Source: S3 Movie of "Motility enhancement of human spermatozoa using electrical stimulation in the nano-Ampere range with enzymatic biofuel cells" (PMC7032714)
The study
The authors place human spermatozoa, prepared from semen by routine methods including swim-up, in culture dishes with an enzymatic biofuel cell. Glucose oxidase at the anode and bilirubin oxidase at the cathode drive a nano-Ampere current through the medium (Ham's F10 with serum protein substitute). They test what this current does to the sperm.

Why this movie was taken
It is the 250 nA (250 nA/cm2) sample of a set that also has an unstimulated control and a 112 nA sample. It is a single-panel clip from a computer-assisted sperm analysis (CASA) system, 10x positive phase contrast, with no fluorescent marker. The red and blue lines and yellow circles are overlays, apparently drawn by the CASA software; the paper does not define the colours. 25 frames; frame interval not stated and no clock printed. Stimulation was for 1 h or 2 h in the study; which applies to this clip is not stated. Scale bar 100 µm.

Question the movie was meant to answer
How do sperm exposed to this current move, in path shape and distance covered?

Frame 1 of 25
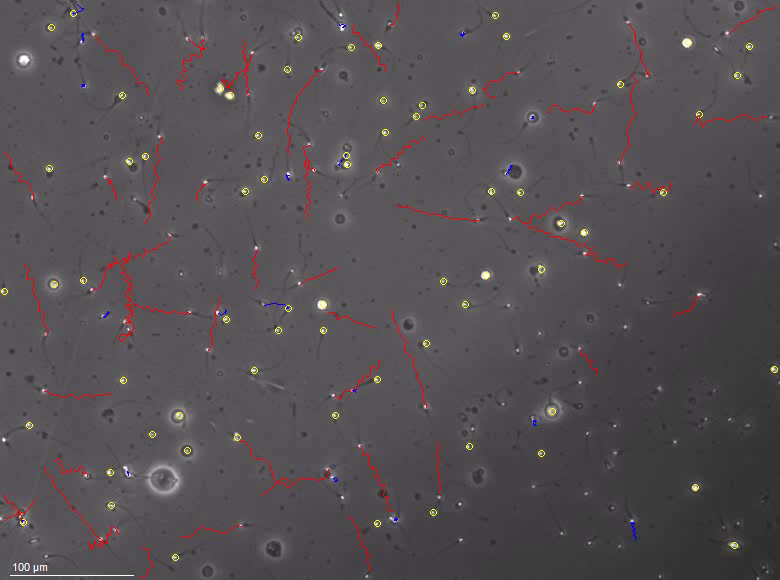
The system is a population of human spermatozoa, each with a compact head, a mitochondria-packed midpiece and a flagellum. Dynein motors burn ATP from glycolysis and respiration to bend the flagellum, and each beat swings the head sideways as it drives the cell forward. Beat shape is tuned by intracellular pH, cAMP/PKA and calcium, which in mammalian sperm enters largely through CatSper (PMC9205950). A current in the medium could act on this control through membrane potential or ion channels, but glucose oxidase chemistry could also alter glucose, oxygen, pH or peroxide. This clip tests the motile outcome, not the mechanism.

The sample is already mixed in activity. Many phase-bright heads with faint tails sit at one end of long tracks, the longest single ones about 85 µm; since these are complete in the first frame, they probably summarise the whole clip rather than past swimming. Some are nearly straight, others finely zigzagged, as expected from side-to-side head movement, and a few swing widely or are convoluted. Short tracks suggest sperm that barely advance, and circled objects are probably scored as static, though some bright round ones look like other cells or debris. Many heads in the dim corner carry no track or circle at all. Headings point in many directions, so no common drift or alignment to the current is evident. One still frame without the control cannot show stimulation.

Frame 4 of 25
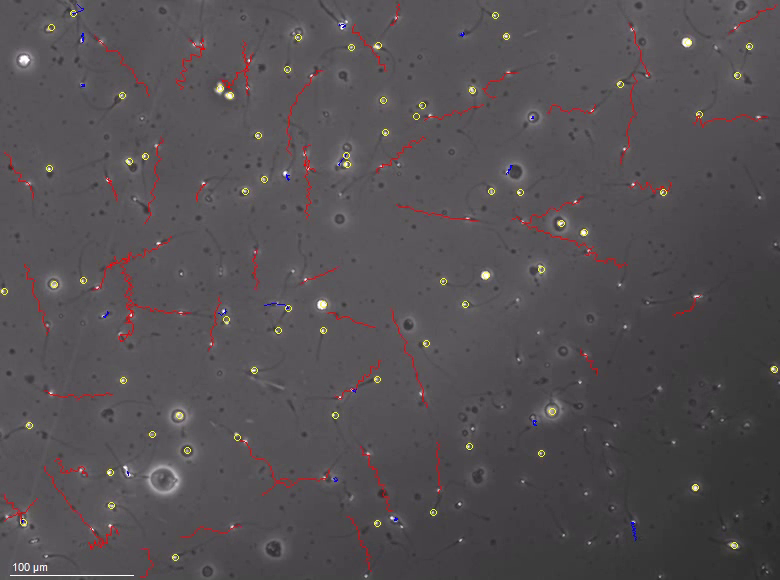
Progressive sperm are swimming: in three frames the faster cells advance roughly 7–12 µm head-first, with the flagellum trailing. They follow their tracks inward from the ends where they began, confirming that the lines show the path still to come. A track of about 85 µm over 25 frames fits this pace. Without a frame interval it cannot be turned into speed. Several sperm in the dim corner swim too, although no track marks them, so the overlay misses some motile cells.

Heads also swing sideways while advancing, as expected when dynein-driven flagellar bends push the head against the fluid. A fine zigzag costs little, since such cells gain 9–10 µm like their smoother neighbours; cells whose heads swing widely gain only about 4 µm, perhaps because more of their beat goes into lateral movement, though this alone is not evidence of hyperactivation. One sperm is making a tight turn: its head goes about 11 µm one way and is already swinging back, probably because its flagellum bends more to one side.

Circled sperm hold position, so they are immotile or stuck, and viability cannot be judged. Neighbours swim in different, even opposite, directions, so bulk flow is not carrying them and no shared heading to the current appears. Whether stimulation raised motility still requires the control.

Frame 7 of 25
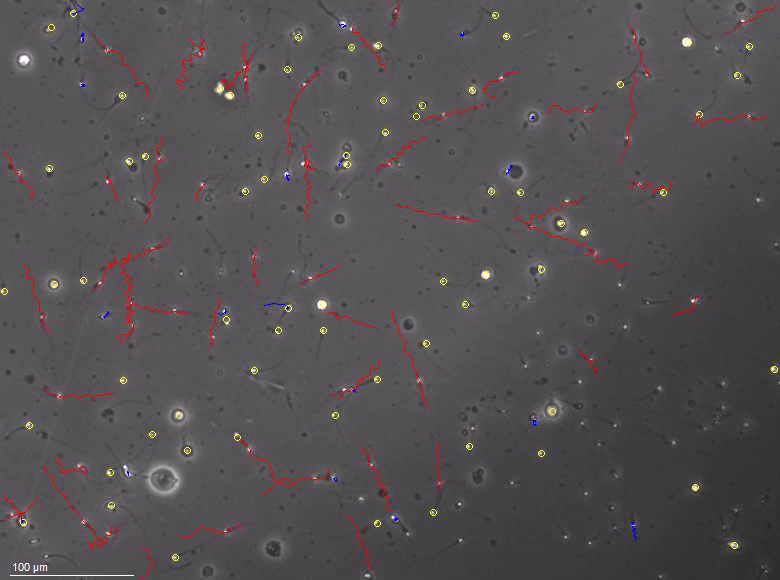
The progressive sperm keep a steady stroke. The fastest cells cover about 8–11 µm in these three frames, the same pace as before, with headings largely kept. Such constancy fits flagella in a sustained beating state, with ATP supply and dynein activity holding over this very short window, and it argues against an abrupt change of motility mode.

The cells differ in how the beat becomes progress. Sperm on smooth tracks gain ground nearly every frame, while a slower cell on a short, wide zigzag swings its head to one side and back as it gains only about 5 µm. The turning sperm closes a loop only about 6 µm across and moves off onto a straighter, zigzag course in a new direction. A temporarily asymmetric beat, perhaps calcium-dependent, or contact with the surface could cause that turn; one cell cannot decide between them.

Two other sperm cross paths nearly at right angles, their heads within about 5–7 µm around frames 5–7, and both keep moving, so a close pass need not stop a flagellum. Circled sperm still do not move, and swimmers still head in conflicting directions, so self-propulsion remains the best explanation for the movement.

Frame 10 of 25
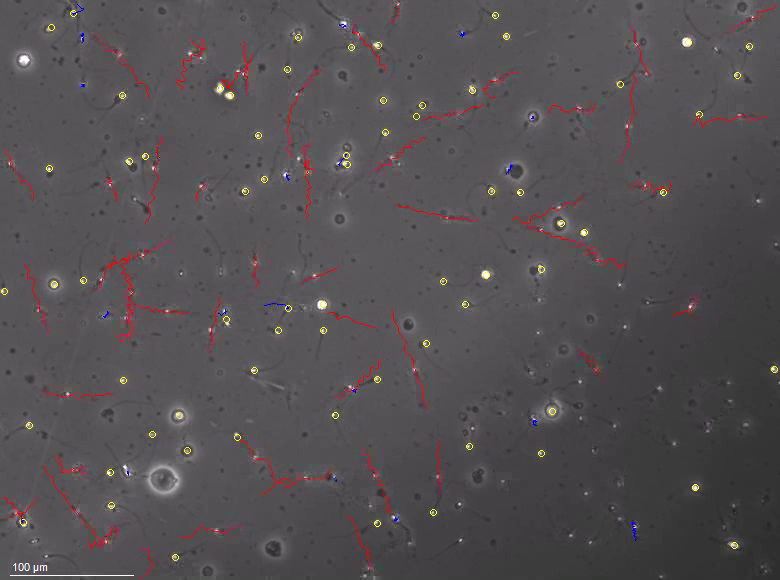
The progressive sperm are still swimming steadily, with no sign of a pause, acceleration or change of mode. The faster cells gain another 8–11 µm in three frames, about the same pace as before, so their flagella appear to keep a stable beat.

The size of the head swing, more than its presence, goes with lost progress. Finely zigzagged sperm gain about 8–9 µm, as much as smooth swimmers, whereas cells that swing widely gain only about 4–6 µm. The head probably recoils against each flagellar bend, and a larger recoil spends more of the stroke sideways, although with an unknown frame interval the zigzag may undersample the beat.

A few short-track sperm advance only 2–3 µm. Their flagella may produce too little net thrust, or contact with the dish may hold them back. Circled cells stay put, and neighbours still swim in opposing directions, again without drift or shared orientation.

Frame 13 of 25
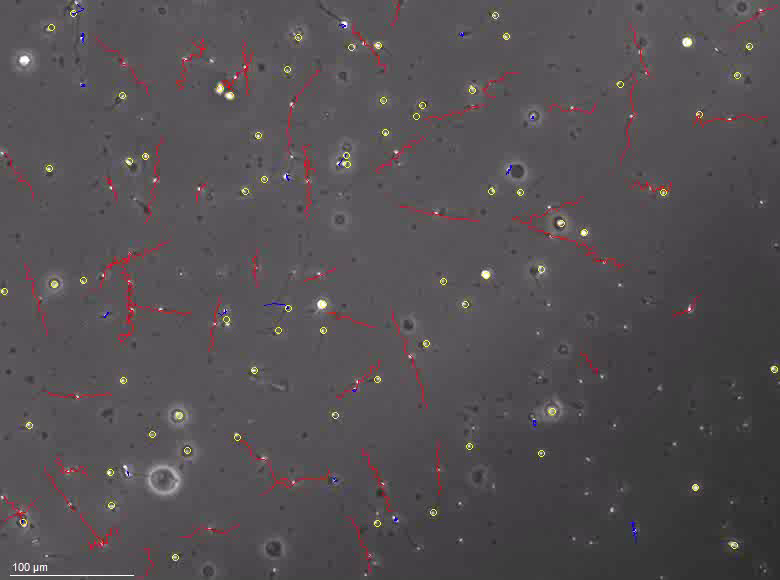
The progressive sperm keep swimming steadily past the halfway point. Faster cells gain about 8–12 µm in three frames with headings retained, so their flagella appear to hold the same beat. That still describes only a very brief window and cannot reveal how the current changed motility.

This interval shows how sperm behave when their paths come close. The cell that looped earlier now advances along a zigzag, with another sperm about 20 µm ahead on nearly the same course, while a third approaches from the side. None visibly stops or turns away. The shared course could be chance; a common response to the dish surface or local flow is possible, but one pair cannot show it. Elsewhere, two sperm beside a round cell pass on diverging headings, again arguing against drift.

Short-track cells gain only about 3–4 µm, and circled sperm remain in place. Flagella look fainter here, probably from image compression rather than a change in beat.

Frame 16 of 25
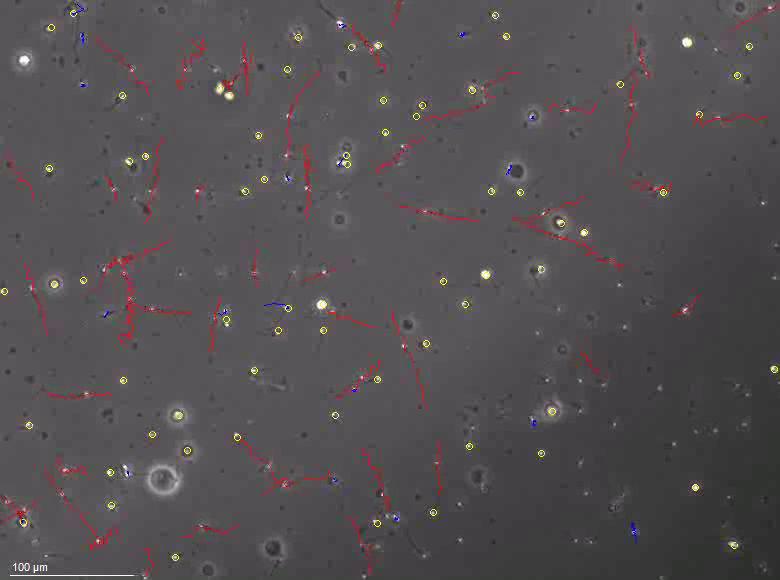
The sperm keep swimming at their established pace: faster cells gain about 8–11 µm in three frames without a pause or sharp turn, consistent with a stable flagellar beat. A sustained beat needs continuing ATP turnover, but the clip cannot say whether glycolysis or respiration supplies it.

The crossing group is now more informative. The once-looping sperm and the one ahead stay about 21–22 µm apart, while the leader and the sperm approaching from the side close from roughly 22 to 11 µm. A slower sperm also enters the junction from the opposite side. None has visibly stopped or turned, suggesting any hydrodynamic interaction is still weak; the meeting may simply be chance.

Short-track sperm gain only a few micrometres, and circled cells remain static. In the dim corner many sperm have carried no track or circle since the start, although several swam there at up to about 8 µm per three frames, nearly the pace of the fast tracked cells. The overlay therefore undercounts motile sperm and should not be read as a complete motile fraction.

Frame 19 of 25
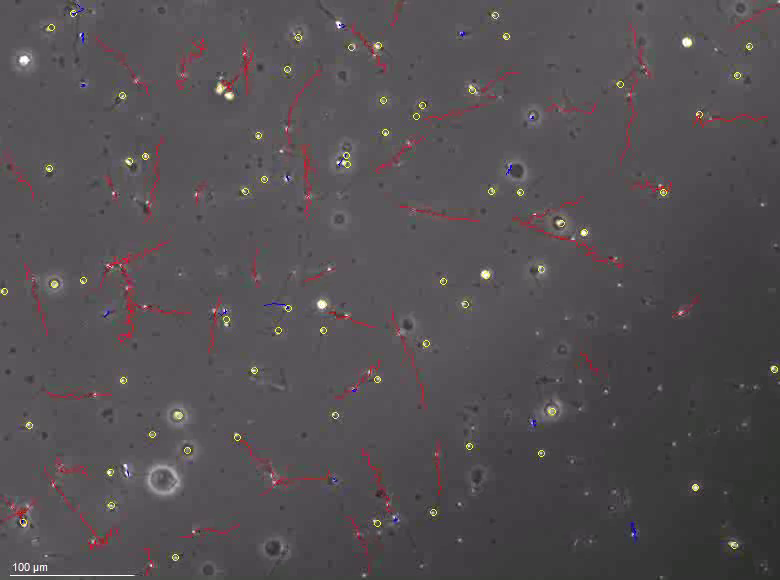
The faster sperm keep their stable beat, gaining about 8–11 µm in three frames, but some now meet. In the crossing group, the sperm from the side has entered the junction, where the slower one arrives from the opposite side; their heads lie too close to separate with confidence. The leader is about 9–10 µm from this pair, with the once-looping sperm still roughly 19 µm behind. Another two sperm on converging paths close to within about 6 µm.

No obvious stop or reversal accompanies these approaches. Self-propulsion probably dominates over any attraction or repulsion between the flows the cells make, though the sperm may also pass at different depths. Elsewhere a sperm from the earlier crossing, now without a track, swims across the line of a sperm on a curved course. It keeps much the same heading as before, roughly at right angles to the other cell and about 18 µm ahead of it, and gains about 5 µm; this again shows that the overlay misses motile sperm. Circled cells remain static, and opposing headings still argue against drift.

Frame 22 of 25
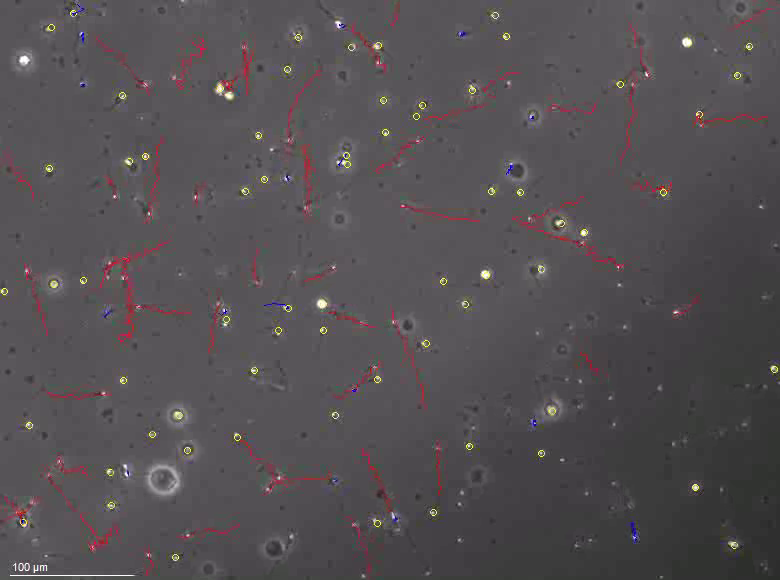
The sperm carry their forward drive through the close encounters, though one changes course. The two on converging paths that had come within about 6 µm have crossed and separated to roughly 13 µm, both still moving. In the crossing group, the merged pair again resolves as two heads about 12 µm apart; one lies on the side sperm's onward course, so that cell has probably passed through.

The leader, which had been nearing this pair, has swung its heading by roughly 55°, away from them, while still gaining about 7 µm. Flow or contact from its neighbours could have turned it, but a briefly asymmetric beat or ordinary path curvature would look the same. The once-looping sperm keeps to its zigzag and has drawn nearer, to about 15 µm, as the leader bends aside. Any contact therefore did not visibly shut down a flagellum.

The sperm swimming across the curved track continues on its own line for about 8 µm while the tracked cell advances about 9 µm, so neither shows a deflection by the other. Elsewhere, faster sperm gain about 7–11 µm in three frames, so pace is essentially unchanged. Circled cells stay static, and opposed headings persist; an effect of current still cannot be judged without the control.

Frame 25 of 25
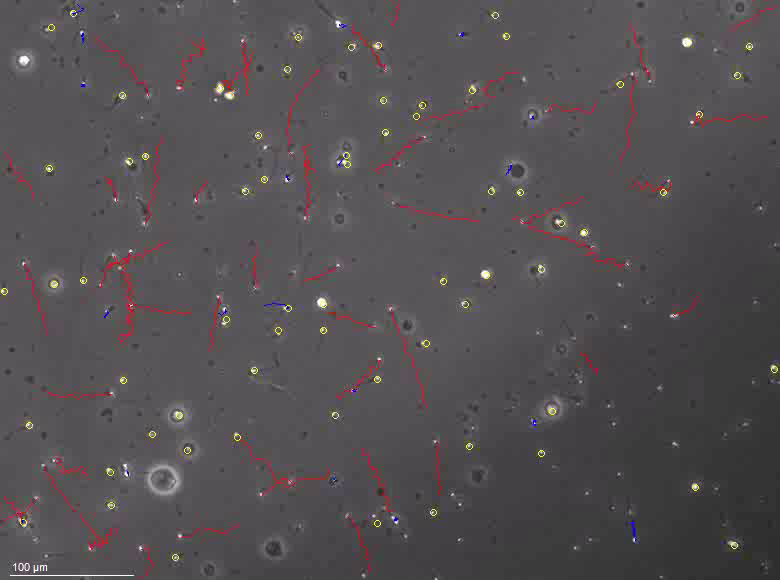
The sperm finish the clip with their swimming intact: faster cells gain another 6–11 µm, about the same pace, so the flagellar beat stays stable. The pair that crossed at close range has separated from 13 to about 26 µm. The leader of the crossing group holds its new heading for another 7–8 µm, with the once-looping sperm still about 16 µm behind, so its turn lasted rather than being a single swing of the head. The sperm that swam across the curved track came no nearer than about 16 µm to the cell on it, and the two now lie about 21 µm apart. Close passes left propulsion intact, probably because contact or hydrodynamic coupling was brief or weak, although the leader's turn leaves open some effect on direction.

Heads now sit at the far ends of most tracks, supporting the lines as whole-clip paths. For fast cells these span about 55–85 µm, mostly straight or finely zigzagged; some longer lines join overlapping tracks of different sperm.

Circled cells never advanced. The clip shows mixed, self-propelled motility without common orientation; whether 250 nA increased it depends on the control.

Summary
Human sperm swim by ATP-driven dynein sliding, which bends the flagellum and pushes the head forward while rocking it sideways. Here the population is mixed from the start: progressive swimmers, weakly advancing cells and immotile or stuck ones share the field. From frame 1 to 25, fast cells gain about 6–12 µm every three frames, with the same average in every interval, and finish about 55–85 µm from where they began, on mostly straight or finely zigzagged paths. Others form a continuum below this: widely swinging or slower cells finish about 30–50 µm away, the weakest 15–20 µm, and circled cells never advance. One sperm makes a tight loop in the first frames and then swims on. Sperm cross within a few micrometres around frames 5–7 and again from frame 16 on, and keep swimming, though one turns by about 55° near a crossing. Headings stay mixed, with no preferred direction among about 55 moving cells, which argues against bulk flow or a common orientation to the current. Times can be given only as frame numbers. The overlay lines are whole-clip paths, and they miss several swimmers, mainly in the dim corner.

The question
Partly. Many sperm exposed to 250 nA swim progressively on straight, gently curved or finely zigzagged paths. The longest single paths cover about 55–85 µm net in 24 intervals, roughly 2.3–3.5 µm per interval. A minority make wide zigzags or advance little, and others stay static. Speed cannot be calculated without the frame interval.

The study's companion clips give a first comparison. Moving sperm here cover about 80% of their head path as net progress, against about 60% and 70% in the two unstimulated clips, where wide zigzags are commoner; net progress per frame is about 2 µm against 1.2 and 1.7 µm. The 112 nA clip resembles this one, while the 250 nA asthenozoospermic clip does not, at about 60%. This fits straighter swimming under current in this sample. It does not show cause: each condition is one field, donors, exposure times and frame intervals are not given, and nothing separates current from glucose oxidase chemistry.

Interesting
1. Some sperm swing widely from side to side yet finish only about 30–45 µm away, while finely zigzagged neighbours go up to twice as far. The wide swingers could have a more asymmetric, calcium-influenced beat, or be held by the surface. The difference is clear but its cause is uncertain, and hyperactivation is not shown. High-speed flagellar imaging with a calcium dye and CatSper inhibition would test it.

2. Sperm pass within about 5–7 µm without visibly stopping (frames 5–7 and 16–22), but one swings its heading by about 55° after coming within 10 µm of two others and keeps the new course to frame 25. Hydrodynamic coupling may turn a cell without slowing it, or this may be ordinary curvature, or the cells may lie at different depths. I am fairly sure propulsion continues, but unsure about interaction. Three-dimensional tracking of many encounters would tell.

3. Static and fast sperm coexist under the same exposure. Static cells may be dead, adherent or unresponsive. The contrast is certain, the reason unknown. Viability and mitochondrial-potential dyes, with the same cells tracked before and during current, would separate these.

